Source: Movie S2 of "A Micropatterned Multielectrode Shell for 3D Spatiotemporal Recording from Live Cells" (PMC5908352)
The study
The authors build chips carrying microscopic four-armed grippers ("shells") with a gold electrode in each arm. The arms are designed to fold around cells lying on them once a copper layer underneath dissolves. Primary ventricular cardiomyocytes from 2-day-old Wistar rats are cultured on the fibronectin-coated chips.

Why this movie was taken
It is part of the check on the state of the cell layer grown on an array of shells, after 3 days in vitro. Cells are loaded with the calcium indicator Fluo-4 AM (brighter when intracellular calcium rises; excited at 488 nm, collected above 516 nm, upright microscope). Single view. The display is false-coloured, apparently from dark blue (low) through green and yellow to white (high); no colour key is given. No drug or stimulus is mentioned. Frame interval, playback speed and scale are not stated.

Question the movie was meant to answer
Does the calcium signal of the cardiomyocyte layer on the chip change over time, and if so, how is any change distributed in time and across the field?

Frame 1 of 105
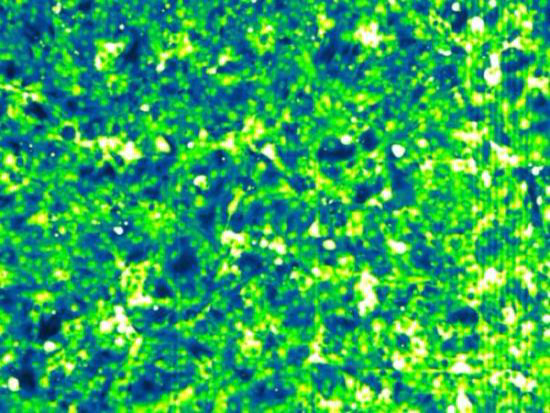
A near-continuous layer of neonatal rat ventricular cardiomyocytes, three days in culture, covers the chip, probably with some cardiac fibroblasts, which commonly accompany such preparations. In cardiomyocytes generally, an action potential opens L-type calcium channels, and the entering calcium triggers further release through ryanodine receptors on the sarcoplasmic reticulum. Cytosolic calcium rises within tens of milliseconds and drives contraction, then falls over hundreds as SERCA and the sodium-calcium exchanger clear it. Neonatal myocytes often beat spontaneously, and gap junctions can pass excitation between them, so a well-coupled layer would brighten almost together or as a fast wave, whereas poorly coupled cells would flicker independently. Fluo-4 is here to distinguish these.

In this frame most of the layer gives a patchy, low-to-intermediate signal, with dark patches that may be gaps or thin, poorly loaded cells. Scattered compact, saturated bodies are probably rounded, calcium-overloaded or dying cells, or thick clumps holding more dye. Because Fluo-4 is not ratiometric, these differences mix calcium with loading and thickness, and the fine parallel stripes along one side may reflect the chip or the imaging rather than calcium. No wavefront is evident, but one frame cannot say whether the layer is resting or partway through a transient.

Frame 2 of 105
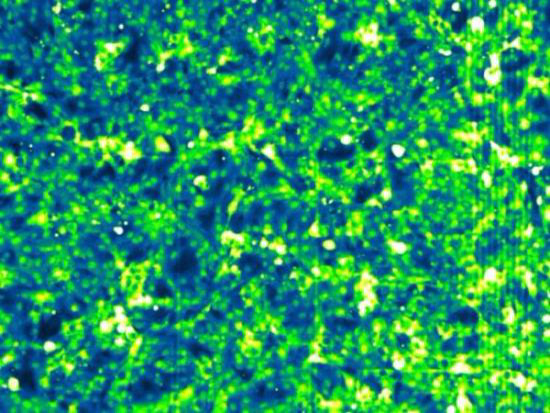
The layer's cytosolic calcium is probably falling, which would mean the first frame caught it partway through a transient rather than at rest. Fluo-4 dims by a modest amount across nearly the whole field in one frame step, with intermediate-signal cells dropping toward the low range while keeping their shapes and positions. If this is relaxation, SERCA is pumping calcium back into the sarcoplasmic reticulum and the sodium-calcium exchanger is expelling the rest.

The decline has no visible front and spares no large region, as expected if gap-junction-coupled myocytes had fired nearly together. The compact brightest bodies stay bright, consistent with non-cycling, overloaded or dye-rich cells, although display saturation could hide a drop in them.

A single dimming step could also come from a lamp fluctuation or early bleaching. Recovery of the signal, especially if repeated, would argue against bleaching and favour beating.

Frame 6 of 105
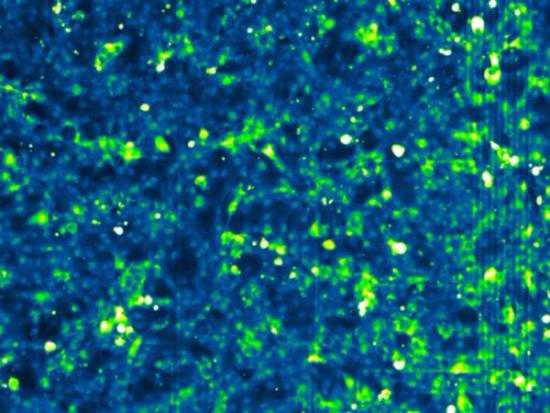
The myocytes keep clearing calcium from their cytosol, and the decline is smooth and slowing. Fluo-4 falls clearly over the first three steps and less over the last, as expected when SERCA and the sodium-calcium exchanger have less calcium left to remove. Most of the layer now sits near the low end of the scale. It dims together with no travelling edge, consistent with cells that fired nearly in synchrony, though the upstroke was not recorded.

The dark patches change little as their surroundings fall toward them, so they are probably gaps or cells not taking part. The bright bodies split into two groups: several irregular clumps drop out of saturation, so they are probably thick or dye-rich myocytes sharing the transient, while many compact round bodies stay saturated. This refines the earlier view that the brightest bodies do not cycle.

A sustained decline makes brief lamp flicker unlikely, but bleaching is excluded only if the signal recovers.

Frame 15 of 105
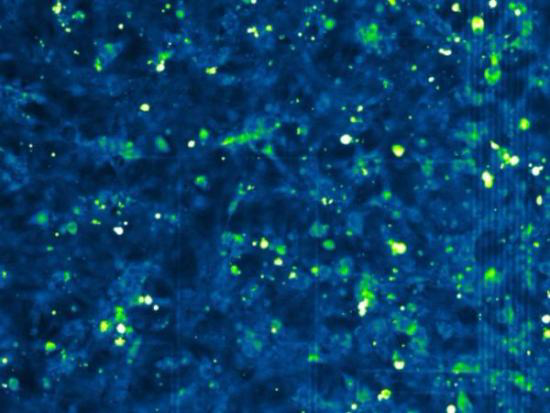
The layer is approaching its diastolic calcium level, probably because SERCA and the sodium-calcium exchanger have removed most of the released calcium. Fluo-4 keeps falling in ever smaller steps, continuing the slowing seen by frame 6, and barely changes over the last few frames. No front crosses the layer as it dims.

The loss is selective. Small rounded patches, probably nuclei or the thick centres of myocytes, fade most, leaving a faint strand-like texture that may be stretched cells or fibroblasts. Small puncta beside them persist, even unsaturated ones, and stand out more; they are probably dye trapped in organelles or debris. Bleaching or a dimmer lamp should have dimmed these too, so a real calcium fall is now more likely, though only recovery would settle it.

Several compact round bodies also leave saturation, so being round does not by itself mark a cell as non-cycling.

Against this decline a few cells already release calcium alone. Between frames 12 and 14 a small body near one end of the bright elongated group, an oval cell near its other end and a spot among puncta each brighten briefly, without recruiting neighbours.

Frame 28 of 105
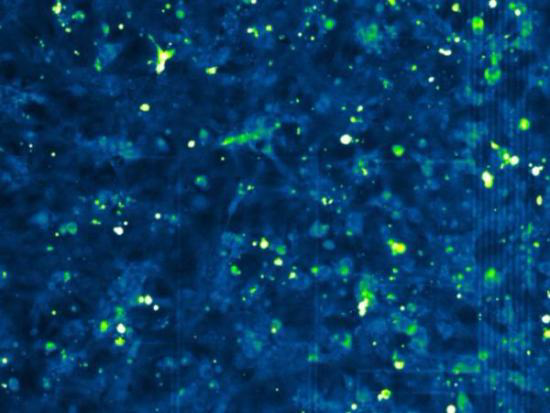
Most of the layer stays in the low-calcium state it was approaching, but several single cells now raise calcium on their own. A small rounded cell brightens between frames 21 and 23 and has largely faded by frame 28, while the ring-like cell touching it barely changes. At frames 27 to 28 a branched cell fills abruptly with Fluo-4 signal, revealing a thin process, beside a body that was already saturated. A small spot a short way from it flashes at frame 27 and halves within two frames, and a few weaker rises appear elsewhere. The lamp cannot cause such local rises, so some cells can still make calcium transients.

None visibly spreads, so these cells are probably weakly coupled to their neighbours. They could be isolated myocytes releasing sarcoplasmic calcium spontaneously, or fibroblasts releasing it through IP3 receptors; shape alone cannot decide.

Elsewhere, many rounded bodies keep fading slowly while most puncta persist. The rounded cell's calcium falls within a few frames, far faster than the layer's long tail, so slow calcium clearance or some bleaching remains possible there.

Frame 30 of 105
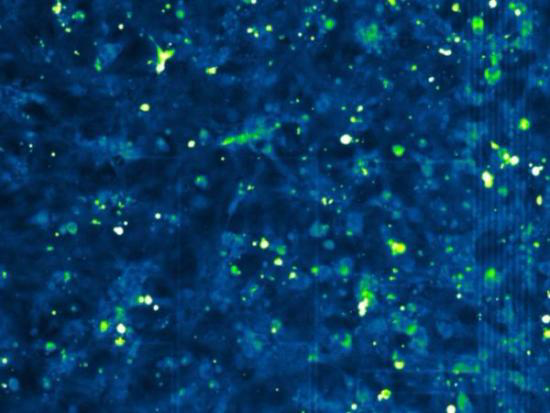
More single cells raise their own calcium while the rest of the layer stays low, so local activity is recurring but scattered. A small round body just below one of the saturated pairs is barely distinguishable at frame 28, appears at frame 29 and is brighter at frame 30. A second small body a short distance away brightens more faintly. Across the field, a small round cell just beyond the upper end of the bright elongated group climbs over the same two frames to almost twice its resting signal. The cells between them do not visibly brighten, so a shared signal is possible, but independent calcium release fits at least as well. Either IP3 receptors or the sarcoplasmic reticulum could be the source.

The branched cell stays bright after its abrupt rise, with little decline over two frames. It is holding calcium up longer than a beat-like transient would if frames are closely spaced, but without the frame interval its kinetics cannot identify the cell type. No layer-wide upstroke has returned, so coordinated beating is not yet shown, and bleaching may still contribute to the earlier decline.

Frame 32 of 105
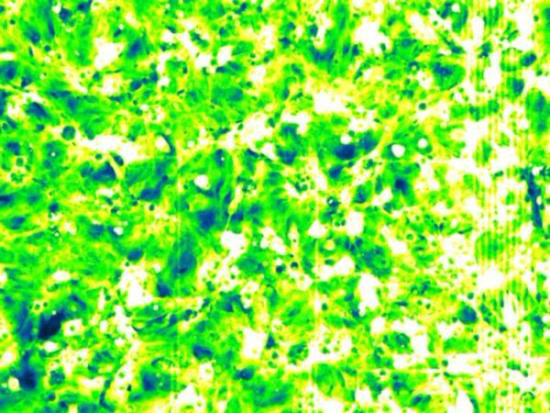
The layer fires as a coupled sheet. Cytosolic calcium starts rising across the field by frame 31, most visibly in rounded bodies and granular clusters that are probably myocytes, then jumps in one frame step until many cells saturate. This is the upstroke missing so far. It probably reflects a shared action potential passed through gap junctions, with L-type calcium entry triggering ryanodine-receptor release.

No front is visible. At frame 31 every region has already risen by a similarly small amount, about a twentieth of the full jump, so all regions begin within a fraction of a frame and any wave must be faster than the movie resolves. The small round cell that was climbing at frames 29 to 30 is already ahead of its neighbours at frame 31.

At first the myocyte bodies brighten while many isolated puncta barely change, which argues against a lamp surge. This recovery means bleaching cannot explain most of the earlier decline. Since calcium now far exceeds frame 1, that frame was probably already well into a decay.

Most formerly dark areas now light up, so they held thin or low-calcium cells. A few patches stay dark and remain candidates for gaps or non-responders. One upstroke does not yet show regular rhythm.

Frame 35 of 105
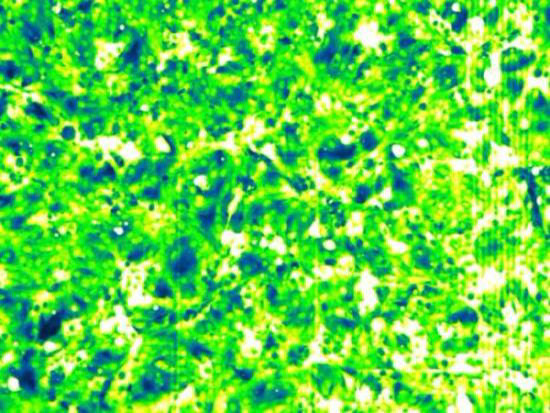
The sheet passes its calcium peak and starts to relax. Fluo-4 holds near its maximum for about one frame after the upstroke, with a few patches still rising. It slips at frame 34 and falls more steeply by frame 35, again without a visible front. This fast-rise, slower-fall shape fits a shared myocyte transient: release ends, then SERCA and the sodium-calcium exchanger overtake entry. Display saturation may exaggerate the plateau.

As the surrounding signal drops, many small rounded patches stand out, and at least one rectangular cell shows two of them. Their sites were no brighter than the surrounding cytoplasm when the sheet fired at frame 32; they peak about a frame later, near frame 34, and are half again as bright by frame 35. A late peak fits nuclei better than thick cytoplasm, which would have been bright from the start. In neonatal mouse ventricular myocytes, nuclear calcium both peaks and declines later than cytosolic calcium (PMC4405540).

A spindle-shaped cell with a thin process jumps with the sheet at frame 32, but its body keeps brightening until about frame 34. That lag matches the rounded patches, so it may reflect a nucleus or slower release in the thick cell body.

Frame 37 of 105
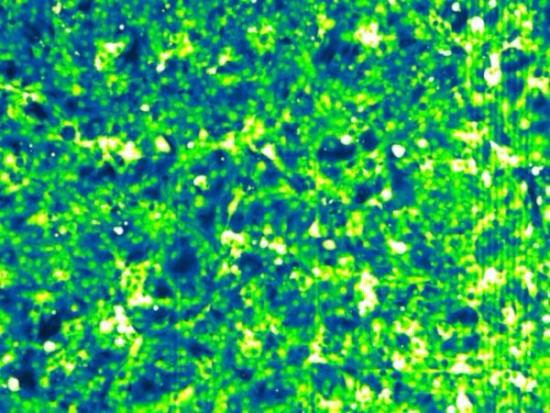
The sheet is in the main fall of its calcium transient, with SERCA and the sodium-calcium exchanger probably now removing calcium well faster than it enters or is released. Fluo-4 drops strongly in both frame steps, again across the whole field and without a travelling edge, so the cells are relaxing together as they fired together. The sheet is half-way down by about frame 36, three frames after its peak. The side that stays brighter was already brighter at frame 35, so it need not be clearing later.

The cytoplasm between the small rounded patches falls to the low range while the patches hold an intermediate signal, so they stand out as a dense mosaic. This supports reading many of them as nuclei, where calcium equilibrates through nuclear pores and lags the cytosol.

This mosaic at frame 37, five frames after the upstroke, closely matches frame 1 in pattern and level. The movie therefore probably opened about five frames after an unseen firing.

The late spindle-shaped cell now dims too, so its body relaxes after a short lag rather than holding calcium high. Irregular clumps begin leaving saturation, while several compact bodies and puncta barely change, which argues against a lamp effect.

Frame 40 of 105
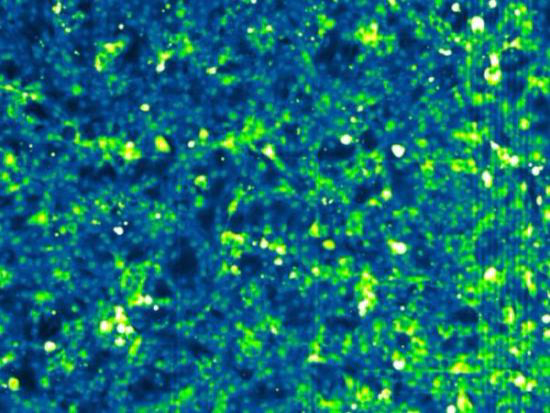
The sheet is completing the fast part of its relaxation, and calcium removal is beginning to slow. Fluo-4 falls strongly from frame 37 to 39 and less in the last step. This is expected as SERCA and the sodium-calcium exchanger have less cytosolic calcium to work on, though the false-colour scale prevents a true rate.

The small rounded patches now follow the cytoplasm down. Most have dropped from intermediate to low signal, though they still stand above their surroundings. Calcium there is therefore falling late rather than being held, which fits nuclei draining into an already cleared cytosol.

Irregular clumps lose saturation but stay brighter than the sheet, probably because several dye-loaded cells overlap there. Many compact bodies and puncta hardly change, so they still look uncoupled from the cycle. The side that was brighter also dims in step, with no front. By frame 40 the layer is already lower than it was at frame 1 and resembles frame 4, so it is retracing the opening decline frame by frame. This supports the view that the movie began during an earlier transient's decay.

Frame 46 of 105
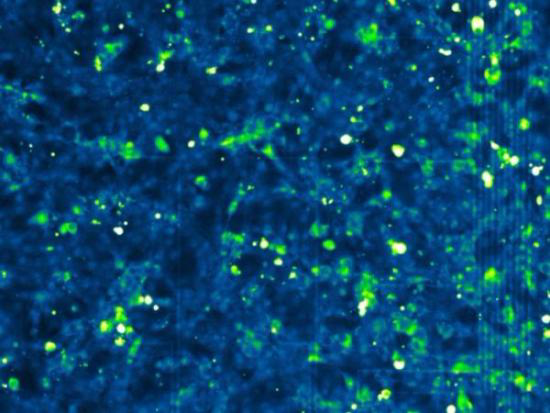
The sheet drains toward its diastolic calcium level, as SERCA and the sodium-calcium exchanger probably clear what is left of the transient. Fluo-4 falls clearly from frame 40 to 43, then in smaller steps to frame 46, again without a front. The rounded patches, probably nuclei, have largely merged into the background, so their lag ends once the cytosol is cleared.

This closely retraces the decline from about frame 4 to frame 10, which strengthens the case that the cells repeat a similar transient. If frames 1 and 37 mark the same phase, the last two firings were about 36 frames apart and the next would come near frame 68, but that is a guess from one recorded upstroke.

Compact bodies and puncta mostly persist, arguing against lamp dimming. An elongated cell group near the centre dims less than the sheet, perhaps through slower clearance or more dye. At frame 45 the small rounded cell that touches a ring-like cell beside the speckled cluster brightens again, having done the same at frame 23. One end of an irregular clump also brightens at frame 44. Their neighbours keep falling, so these cells release calcium outside the shared beat.

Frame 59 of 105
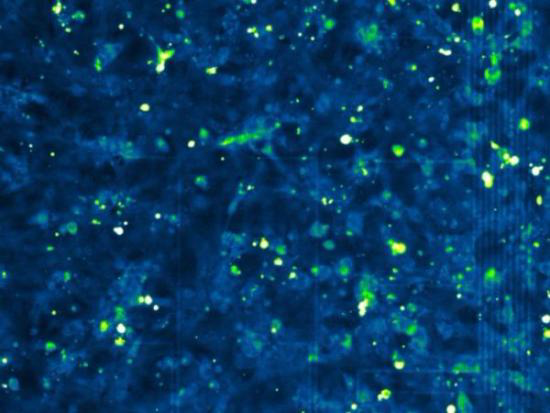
The sheet settles back to low, probably near-diastolic calcium, as SERCA and the sodium-calcium exchanger finish clearing the transient. Fluo-4 drops mainly before frame 53 and then changes little, without a front. Several bright compact bodies slowly leave saturation while most small puncta persist, so some of those bodies were probably clearing calcium late. An oval cell that had been fading with the sheet brightens again at frame 49 and then fades, as it did near frame 13, so it adds small releases of its own.

Against this quiet background, the branched cell with thin processes brightens abruptly at frames 54 to 55, beside its saturated neighbour, and stays bright through frame 59 with slight decline. It repeats the slow transient of frames 27 to 28 after roughly 27 frames, probably from internal stores. Its neighbours again do not follow, which supports weak coupling. The small cell raised at frame 45 fades by frame 53, so its elevation was temporary. Near frame 58 a spot among puncta brightens, as it did around frame 13.

No new sheet-wide firing appears, leaving the guessed return near frame 68 untested.

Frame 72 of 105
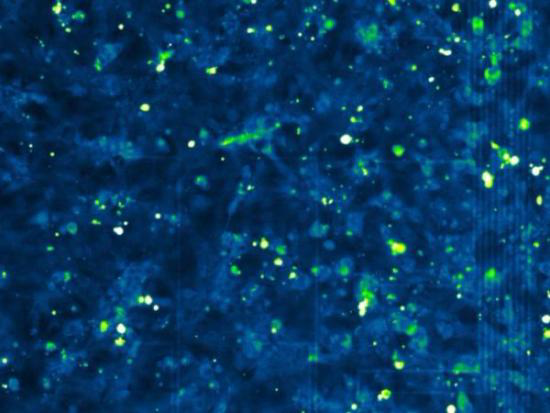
The sheet rests at low, near-diastolic calcium, and the firing I guessed for around frame 68 has not come by frame 72. Fluo-4 barely changes across the layer, so calcium entry and leak are probably balanced by SERCA and the sodium-calcium exchanger. The interval since the last upstroke is now about 40 frames, only slightly beyond the rough 36-frame estimate, so it is too soon to call the rhythm irregular.

Single cells still act alone. The branched cell's calcium falls gradually, mostly by about frame 65, and it is dimmer but still visible at frame 72. Its saturated neighbour does not change, so dye bleaching or a lamp drift is unlikely to explain the fall. This abrupt-rise, slow-fall course suits store release with slow clearance, though not one cell type. Beside a mottled cell cluster, a small round cell brightens by frame 65, persists at 68 and has nearly faded by 70 without recruiting neighbours; the same cell rose more weakly near frame 21. A faint patch just above the spindle-shaped cell flashes at frame 71 and is already dimmer at frame 72, another brief local release.

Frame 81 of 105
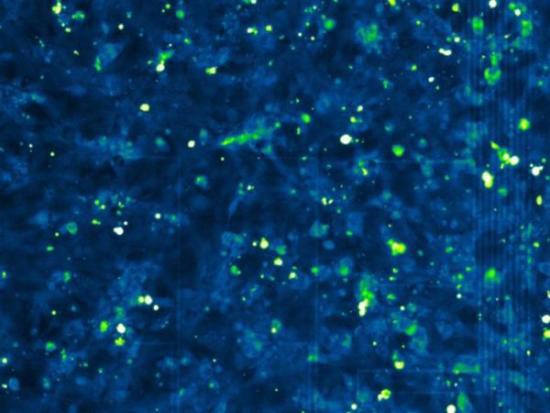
The sheet stays at low, near-diastolic calcium, and the firing I guessed for around frame 68 is now clearly overdue. About 49 frames have passed since the last upstroke, and Fluo-4 barely changes across the layer. The earlier interval, inferred at about 36 frames, therefore does not predict this one: the myocytes probably fire at uneven intervals or are slowing. With no steady decline or slow climb visible, calcium entry and leak still appear balanced by removal, and the cells are probably waiting for a pacemaking cell to reach threshold.

Single cells keep acting alone. The faint patch above the spindle-shaped cell has faded by frame 75. Between frames 79 and 81 the small round cell just beyond the upper end of the bright elongated group climbs to about three times its resting signal, and the small body near the striped region brightens at frame 78, dips, and brightens again at 81. These are the same two cells that rose at frames 29 to 30, just before the sheet fired. Their neighbours stay low, so local store release in weakly coupled cells still fits, but they could also be cells that depolarise early before a beat.

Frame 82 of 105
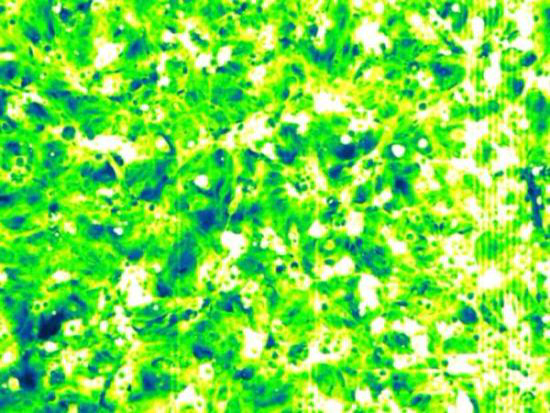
The sheet fires again: cytosolic calcium jumps in one frame step from near-diastolic to high across nearly every cell, saturating some of them. A shared action potential, passed through gap junctions and amplified by ryanodine-receptor release, remains the best explanation. No front is resolved. The pattern also changes along with the brightness, which argues against a lamp surge.

The sites that stood out as rounded patches in the last relaxation are now no brighter than the cytoplasm around them. That is expected of nuclei that calcium reaches late, and not of thick cytoplasm, which would brighten most. Many small round spots stay dark inside bright cytoplasm, ringed by it, but they were also dark through the previous beat and its decay, so they are more likely vacuoles, gaps or dye-poor bodies than unfilled nuclei. A few larger patches also stay low, perhaps gaps or non-responders.

The upstrokes are about 50 frames apart, so coordinated firing recurs, but one recorded interval cannot establish regularity. The small round cell beyond the elongated group was rising just before both firings. It may reach threshold early, but timing alone does not show that it triggers the sheet.

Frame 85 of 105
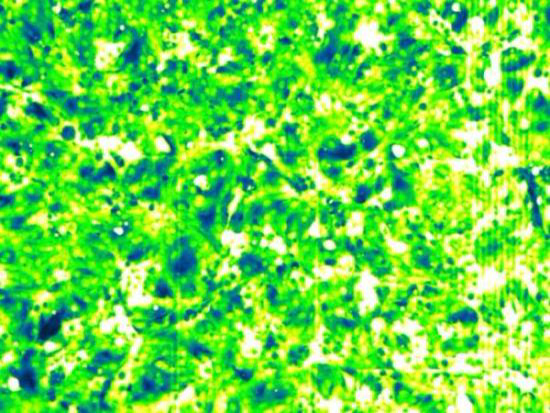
The sheet passes its calcium peak and begins to relax, repeating the previous beat's course. Fluo-4 rises further across most cells until frame 83, slips at 84 and falls more by 85, without a front. SERCA and the sodium-calcium exchanger are probably now outpacing release and entry. The same sequence came about 50 frames earlier, so this is a reproducible shared transient, although saturation hides the true peaks.

The rounded patches again peak about a frame after the cytoplasm, near frame 84, and by frame 85 stay brighter than their draining surroundings, consistent with nuclei lagging. The small dark spots ringed by bright cytoplasm stay dark throughout, as expected of vacuoles, gaps or dye-poor bodies.

Near the centre the same spindle-shaped cell rises with the sheet, but its body peaks around frame 84 and stays high. Its repeated lag resembles that of the rounded patches, so it follows the beat. A nucleus filling late, or slower release and clearance in the thick cell body, could explain it.

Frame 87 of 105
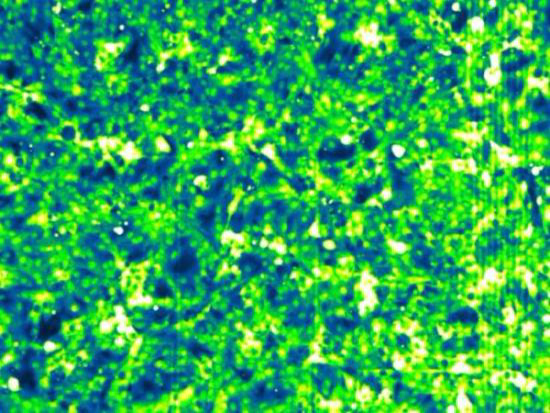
The sheet is in the main fall of its second recorded transient, with SERCA and the sodium-calcium exchanger probably now clearing calcium well faster than it enters. Fluo-4 drops strongly in both frame steps across the whole field, without a front. Five frames after each upstroke the layer reaches a similar state, which also matches frame 1, so the cells repeat the time course of relaxation as well as the firing.

The cytoplasm empties to the low range while many small rounded patches hold an intermediate signal, recreating the earlier mosaic. Its return in a second beat, after patches that started no brighter than their surroundings, again favours nuclei lagging the cytosol.

The spindle-shaped cell keeps dimming, though later than its neighbours, as in the first recorded beat. Irregular clumps partly leave saturation, while isolated puncta and several compact bodies barely change, so a lamp effect remains unlikely. The large dark patches beside them stay low, as expected of gaps or weak responders.

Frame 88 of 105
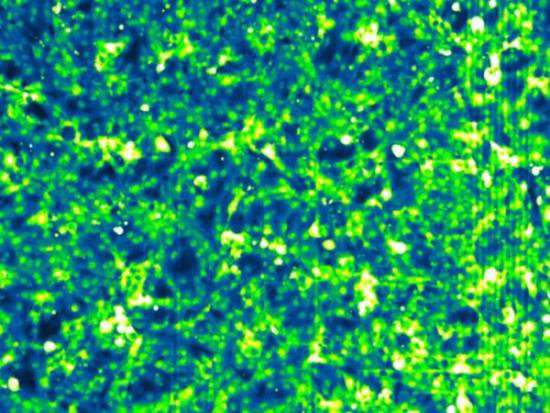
The sheet keeps relaxing from its second recorded transient, still in the fast phase, with SERCA and the sodium-calcium exchanger probably removing calcium well ahead of any remaining entry. In this single step Fluo-4 falls again across the whole field without a front, and the low-signal cytoplasm between the rounded patches widens and joins up.

The rounded patches, probably nuclei, now visibly fall too, though many still stand above their surroundings. Calcium there is draining late rather than being held, as in the first recorded beat.

A smooth, faint area below a compact saturated body also dims, so it is probably a thin or weakly loaded cell sharing the transient rather than a gap. The darkest patches nearby barely change and remain candidate gaps or non-responders. The spindle-shaped cell dims slightly but stays brighter than its neighbours, in keeping with its late course. The saturated bodies and puncta mostly persist, which again argues against a lamp change.

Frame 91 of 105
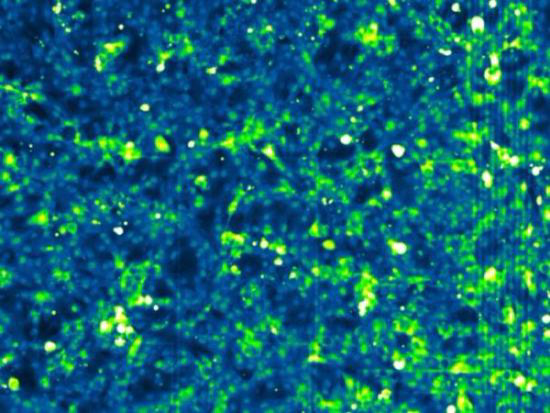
The sheet finishes the fast part of its second recorded relaxation. SERCA and the sodium-calcium exchanger probably slow as cytosolic calcium runs low: Fluo-4 falls clearly to frame 90, then less in the last step, across the whole field and without a front. The rounded patches, probably nuclei, sink toward the cytoplasm, so the mosaic breaks up into scattered islands, as it did eight to nine frames after the first upstroke.

Irregular clumps lose much of their saturation, so they still share the transient. Compact bodies largely persist, and the puncta of speckled clusters stand out because their surroundings dim, not because they release calcium. The spindle-shaped cell's process fades while its body stays bright, perhaps because the thicker body holds more dye or clears later.

Frame 1 marks the phase of frames 37 and 87, so the unseen earlier beat probably came about 36 frames before the first recorded upstroke, against 50 between the recorded two. That hints at an uneven rhythm, as spontaneous cardiomyocyte cultures often show (PMC9541716), but it assumes the earlier transient had the same size and shape.

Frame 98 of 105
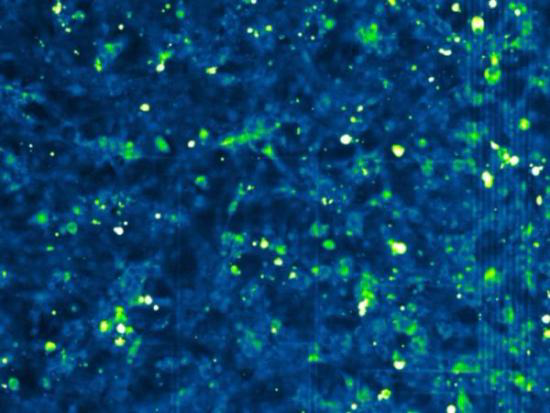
The sheet drains the tail of its second recorded transient, with SERCA and the sodium-calcium exchanger probably taking calcium close to its diastolic level. Fluo-4 falls clearly to frame 95, then in small steps to 98, without a front. Sixteen frames after the upstroke, the layer is again mostly low, much as it was at a similar delay after the first beat, so the slow phase repeats too.

The rounded patches, probably nuclei, have largely merged with the cytoplasm, ending their lag. The spindle-shaped cell's body, still bright at frame 91, now drops to intermediate. It was therefore clearing late, although extra dye could still explain its residual signal. The elongated group near the centre again dims less than the sheet.

A ring-like compact body loses its saturation and others dim partly, whereas most puncta persist. This loss is selective, so it points to slow calcium clearance more than to lamp dimming.

Single cells are active again within the falling sheet. One end of an irregular clump peaks at frame 92, and a spot among puncta near the field's edge brightens at frame 95 and stays up. Both had risen alone earlier, and neither recruits its neighbours.

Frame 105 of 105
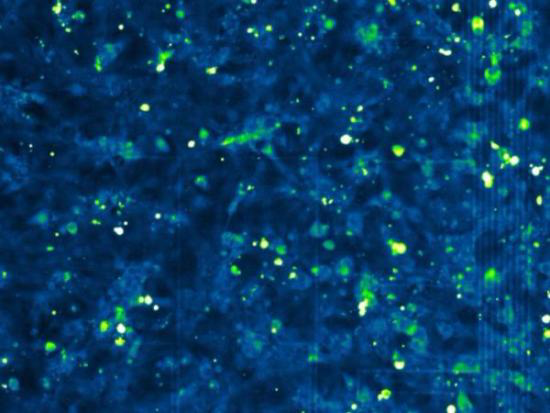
The sheet returns to low, near-diastolic calcium as SERCA and the sodium-calcium exchanger probably remove the last of the second recorded transient. Fluo-4 drops a little to about frame 101, then hardly changes, with no front.

The remaining fall is mostly in slow cells. The spindle-shaped cell's body fades to near background, so late clearance explains its earlier signal better than extra dye. The oval cell that brightened at frame 49 also fades slowly, this time without a new rise. Most puncta and the elongated group persist, arguing against lamp dimming. A few cells act alone again: a spot near the puncta peaks at frame 100, a small body near the branched cell at 101, and the body beside the striped region brightens near 104.

Overall, the layer's calcium does change: two recorded sheet-wide transients, about 50 frames apart, probably follow an unseen one about 36 frames before the first, with many scattered local rises between. The myocytes therefore appear viable and coupled, and their intervals are probably uneven. Rate in seconds and the direction of any wave remain unresolved.

